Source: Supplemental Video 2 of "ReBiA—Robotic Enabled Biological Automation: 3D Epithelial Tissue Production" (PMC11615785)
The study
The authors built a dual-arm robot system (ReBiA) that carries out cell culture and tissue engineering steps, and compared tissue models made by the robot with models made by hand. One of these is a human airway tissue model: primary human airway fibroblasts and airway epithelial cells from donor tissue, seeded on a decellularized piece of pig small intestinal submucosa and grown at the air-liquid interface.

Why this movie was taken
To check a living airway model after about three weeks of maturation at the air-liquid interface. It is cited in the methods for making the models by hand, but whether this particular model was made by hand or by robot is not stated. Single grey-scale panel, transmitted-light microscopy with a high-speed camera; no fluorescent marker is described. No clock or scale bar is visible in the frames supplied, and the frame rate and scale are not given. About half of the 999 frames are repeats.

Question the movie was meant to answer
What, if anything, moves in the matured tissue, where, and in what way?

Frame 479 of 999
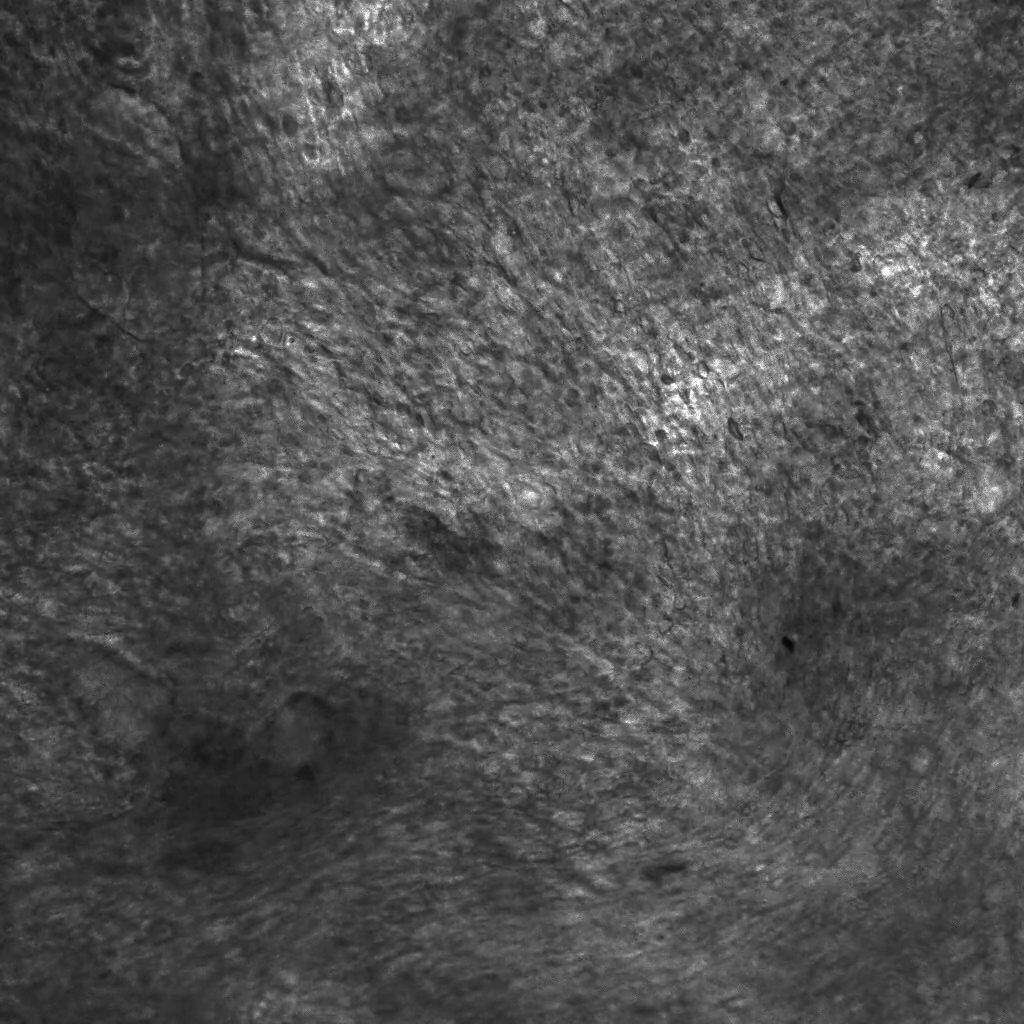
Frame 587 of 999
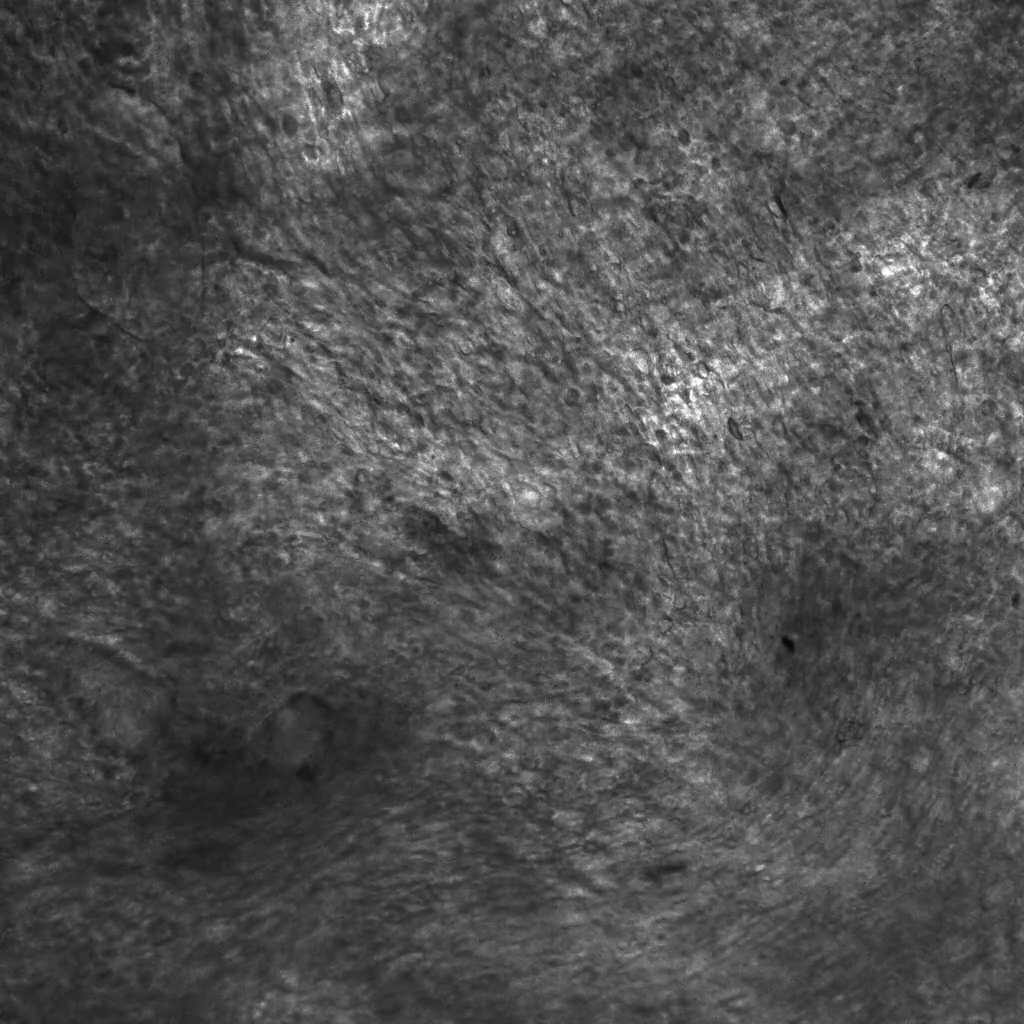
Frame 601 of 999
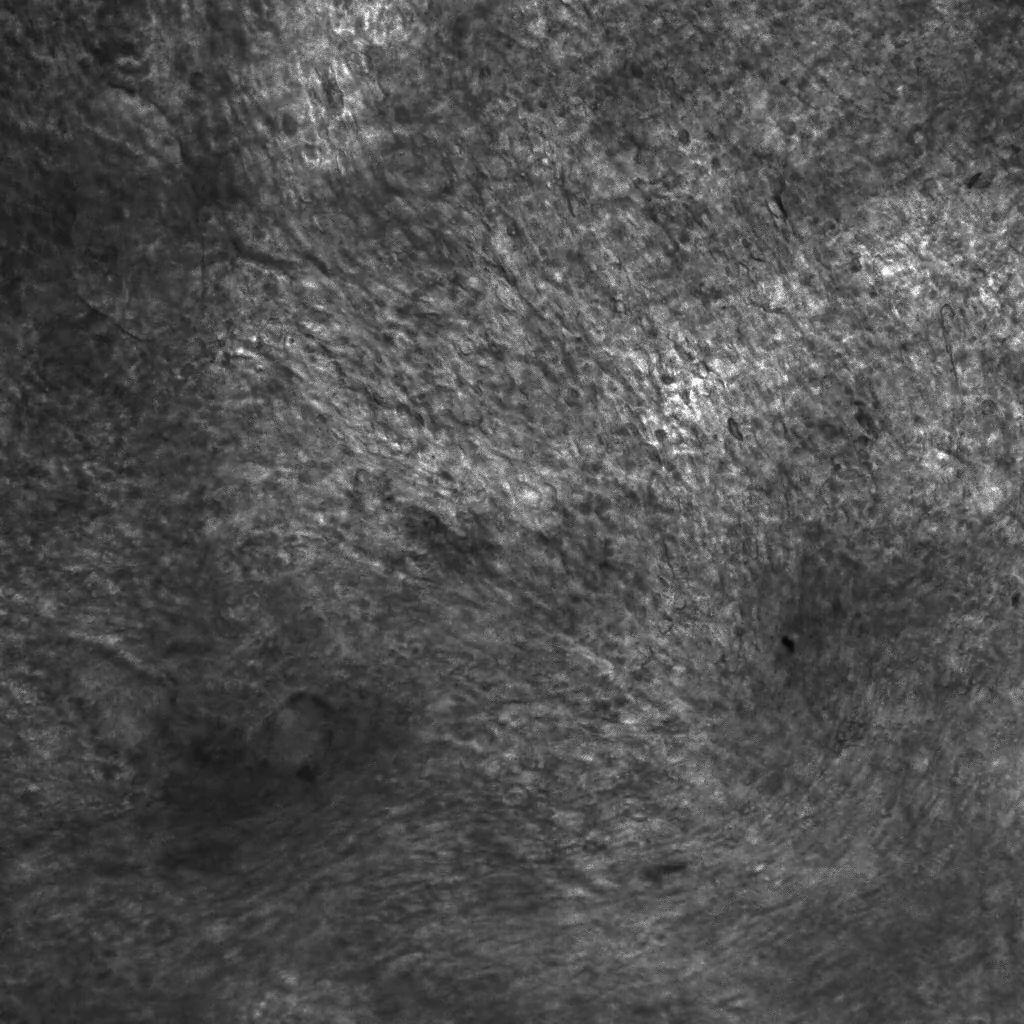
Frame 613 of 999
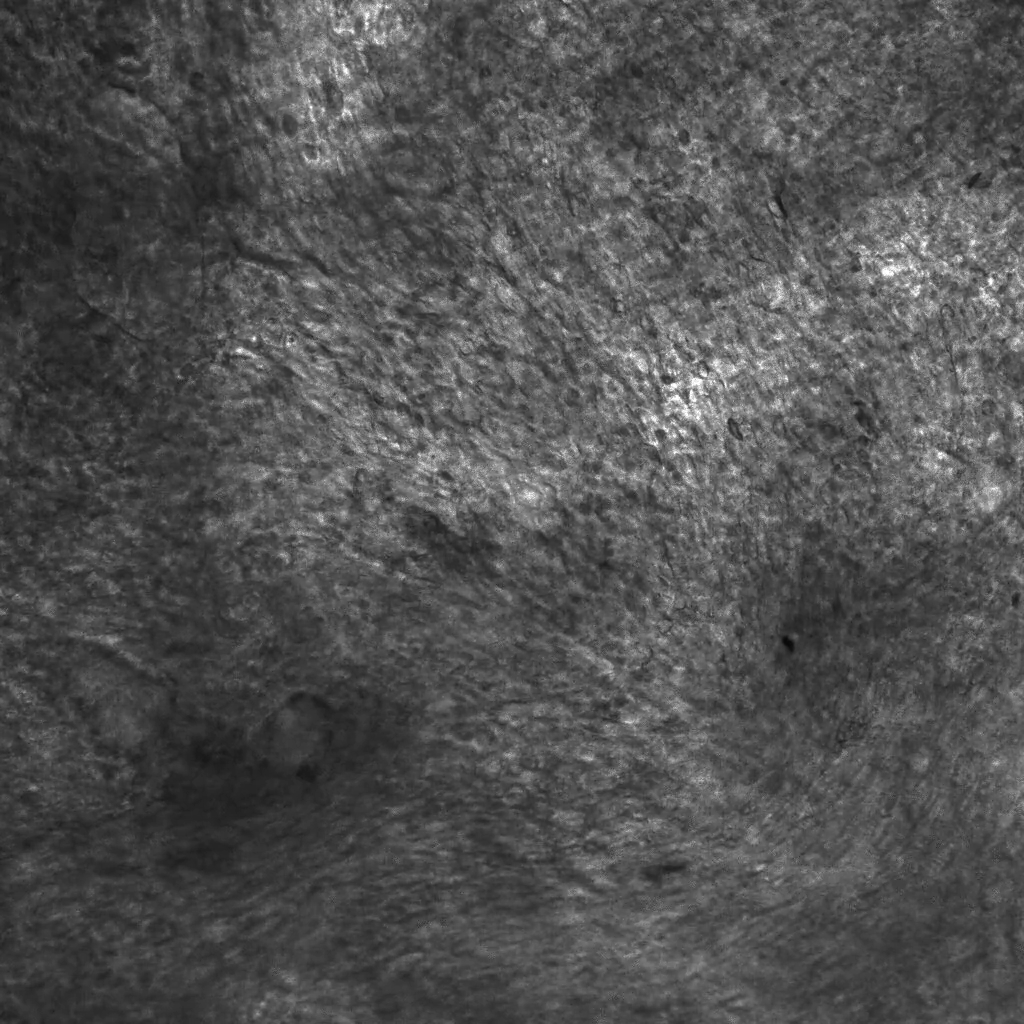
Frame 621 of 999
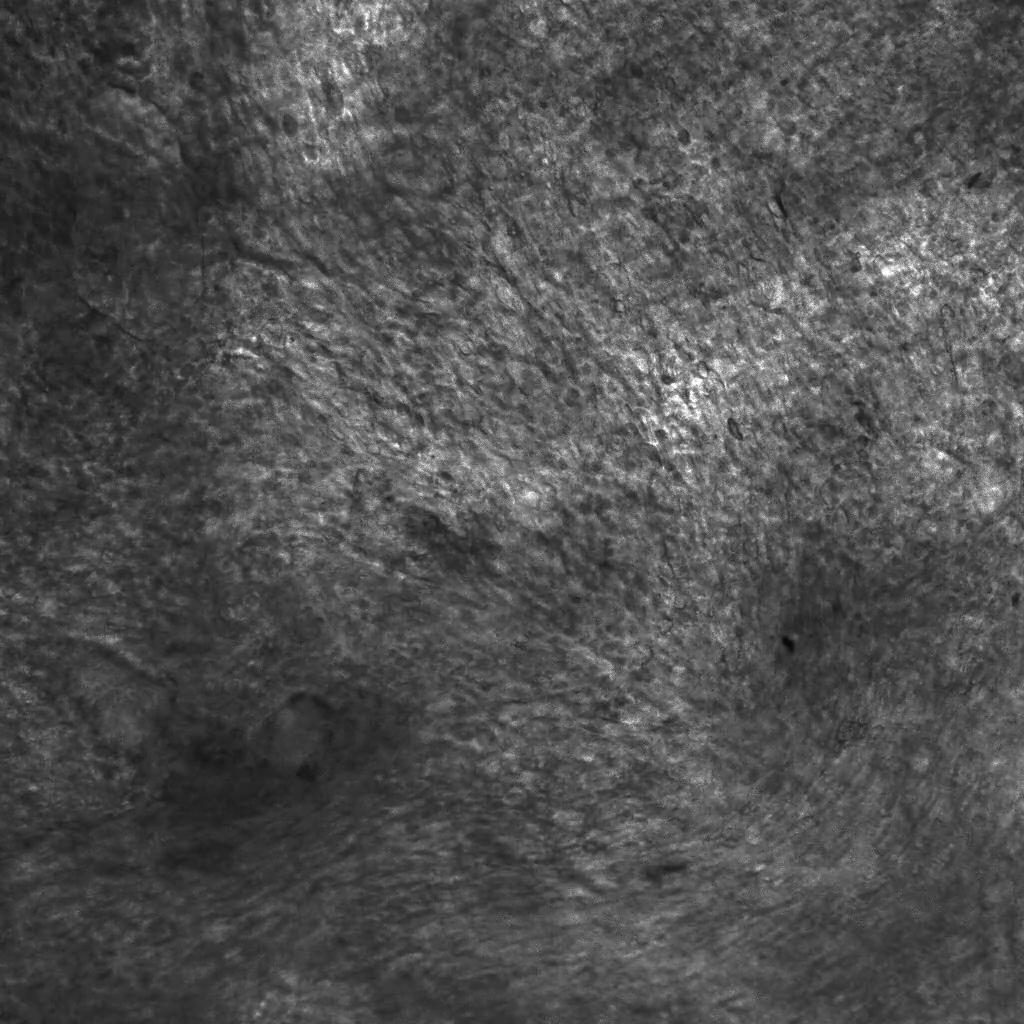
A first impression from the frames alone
A body rocked by the beat creeps to a new resting place and does not return. According to the notes, this body swings by less than a tenth of its width about every 38 frames. It then shifts by a similar amount toward the dim margin over several beats, while tissue a cell's width away stays still. It is the only lasting displacement recorded. Inference: cilia ratchet a tethered load (mucus plug, shed cell or apical protrusion) until the tether yields, then holds again. That would be a natural readout of ciliary force against a yielding, viscoelastic attachment. Local cell contraction or tilting is an alternative. A compression reset at frame 501 lies inside the shift and could sharpen its apparent course.

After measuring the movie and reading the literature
A rocking speck shifts slightly and stays there
In one movie of a lab-grown human airway lining, one dark speck that rocks at about the rhythm of beating cilia moved sideways by about a twentieth of its width, mostly within three to four beats, and had not returned when the movie ended, while the tissue around it stayed still; what moved it was not tested.

The deciding experiments, stopping the cilia and identifying the body, cannot be done on this movie, and the measurements that bear on the ratchet idea do not support it. What remains is one small event in one body.

The movie shows the surface of a three-week human airway model. Much of the bright tissue flickers at periods near 32-36 frames, as expected of beating cilia. In a striped bright patch beside the dim margin lies a ragged dark body about 22 pixels wide. It rocks with a period near 37 frames.

Its resting position drifts slowly, then moves toward the dim margin by 1.3 pixels at the right edge and 0.7 at the left, mostly between frames 480 and 640. Image comparison finds large vectors only across this interval and only on the body. Neighbouring structures differ by at most 0.23 pixels. Of 43 strongly rocking textured tiles elsewhere, none shifts by more than 0.2 pixels. The compression reset at frame 501 produces no jump in the body, though the same test finds jumps in dim tiles.

The event is less sharp than first described. Both edges move faster in that interval than steady drift with matched noise would usually give (p 0.037 and 0.016), but the streak above does not (p 0.93). Creep continues through the movie, and late readings come back slightly. It is fair to say it had not returned by the end, not that it never does.

The cause is untested. An object held loosely and rocked by nearby cilia is my leading reading, at 45%. Yet the body's phase is shared mostly within itself, faintly to about 20 pixels, and not beyond. A body with its own cilia, or a cell changing shape or height, therefore remains possible; its displacement is uneven and its edges sharpen slightly. Its period shortened to about 31 frames after the shift but then recovered while the body stayed put, so period and place are not tied.

Against a ratchet, creep is not fastest when swings are largest, the biggest swings come later without a comparable step, the strokes are nearly symmetric, and the fitted rocking axis before the shift differs from the shift direction. A stepwise advance could not be tested.

The source paper cites the movie only for beating cilia and mucus; Figure 8 shows fixed tissue. The nearest work I opened, PMC5596833, proposes that mucus bundles are transiently anchored as cilia carry them. A beat-resolved shift of this size is all that is left as new: one event, modest interest.

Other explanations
1) The body is, or carries, its own ciliary tuft whose beat and mean position change; nothing yields (~28%). For: rhythm mostly confined to the body; peak spacing changes with time, 38.2, 35.5, 31.3, 37.5 frames (n 9, 4, 3, 4), while neighbouring regions peak at 31.5-36.6 without a lasting trend. Against: both edges and an adjoining streak move.
2) Local contraction, tilting or shape change (~14%). For: displacement is not uniform (dy gradient -0.0145 per px in x); width 22.08 -> 21.49 px; part of the motion is slow creep. Against: neighbours still. Speed cannot be judged without a frame rate.
3) Local focus or height change (~8%). For: body sharpness 6.60 -> 6.83 -> 6.92, neighbour 5.12 -> 5.13 -> 5.18. Against: mean intensity 111.5 -> 111.5; both edges move the same way.
4) Compression or whole-field drift (~3%). Against: checks.
5) Passive mucus relaxation, unrelated to cilia (~2%): not separable here.

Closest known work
NEAREST: PMC5596833 (passages read), piglet trachea: mucus bundles move slowly and unevenly, proposed to be held transiently by goblet-cell MUC5AC. Same: a load held at the surface while cilia act. Differs: long bundles, transport distances, no beat-resolved rocking.
PMC10661087 (passages read): model with breakable goblet-cell bonds and a pinning analogy; uniform flow, no beat.
PMC9060506 (passages read): cilia stretch anchored strands; in CF pigs they recoil. Here there is almost no recoil and the scale is far smaller.
PMC5799192 (passages read): human bronchial cultures, cilia-driven swirls, cell drift 22 um/h over hours.
PMC13345036 (preprint, passages read): particles lag, strands detach; no beat-level displacement.
PMC6197291 (abstract only): bead-loaded isolated cilia.
LEFT AS NEW: only a beat-resolved record of one roughly 1-px change of rest position in one rocking body of unknown identity.

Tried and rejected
Reset artefact: rejected for the body; the same test finds it in dim tiles.
Whole-field drift: rejected.
Second shifted site in the dim margin: not established.
Stepwise ratchet: no power.
Creep in proportion to swing: not supported (-0.31).
Period shortening as part of the shift: withdrawn, since the period recovers without the body returning.
Drive by the wider field of cilia: no phase locking beyond ~20 px; the earlier windowed coherence was uninformative (0.43-0.62).
Neighbour beat power during the shift: only the region below rises (51-55 to 61 thousand units, then 54-58), others roughly flat; not pursued.
Speed, distance, force: not computable without frame rate or scale.

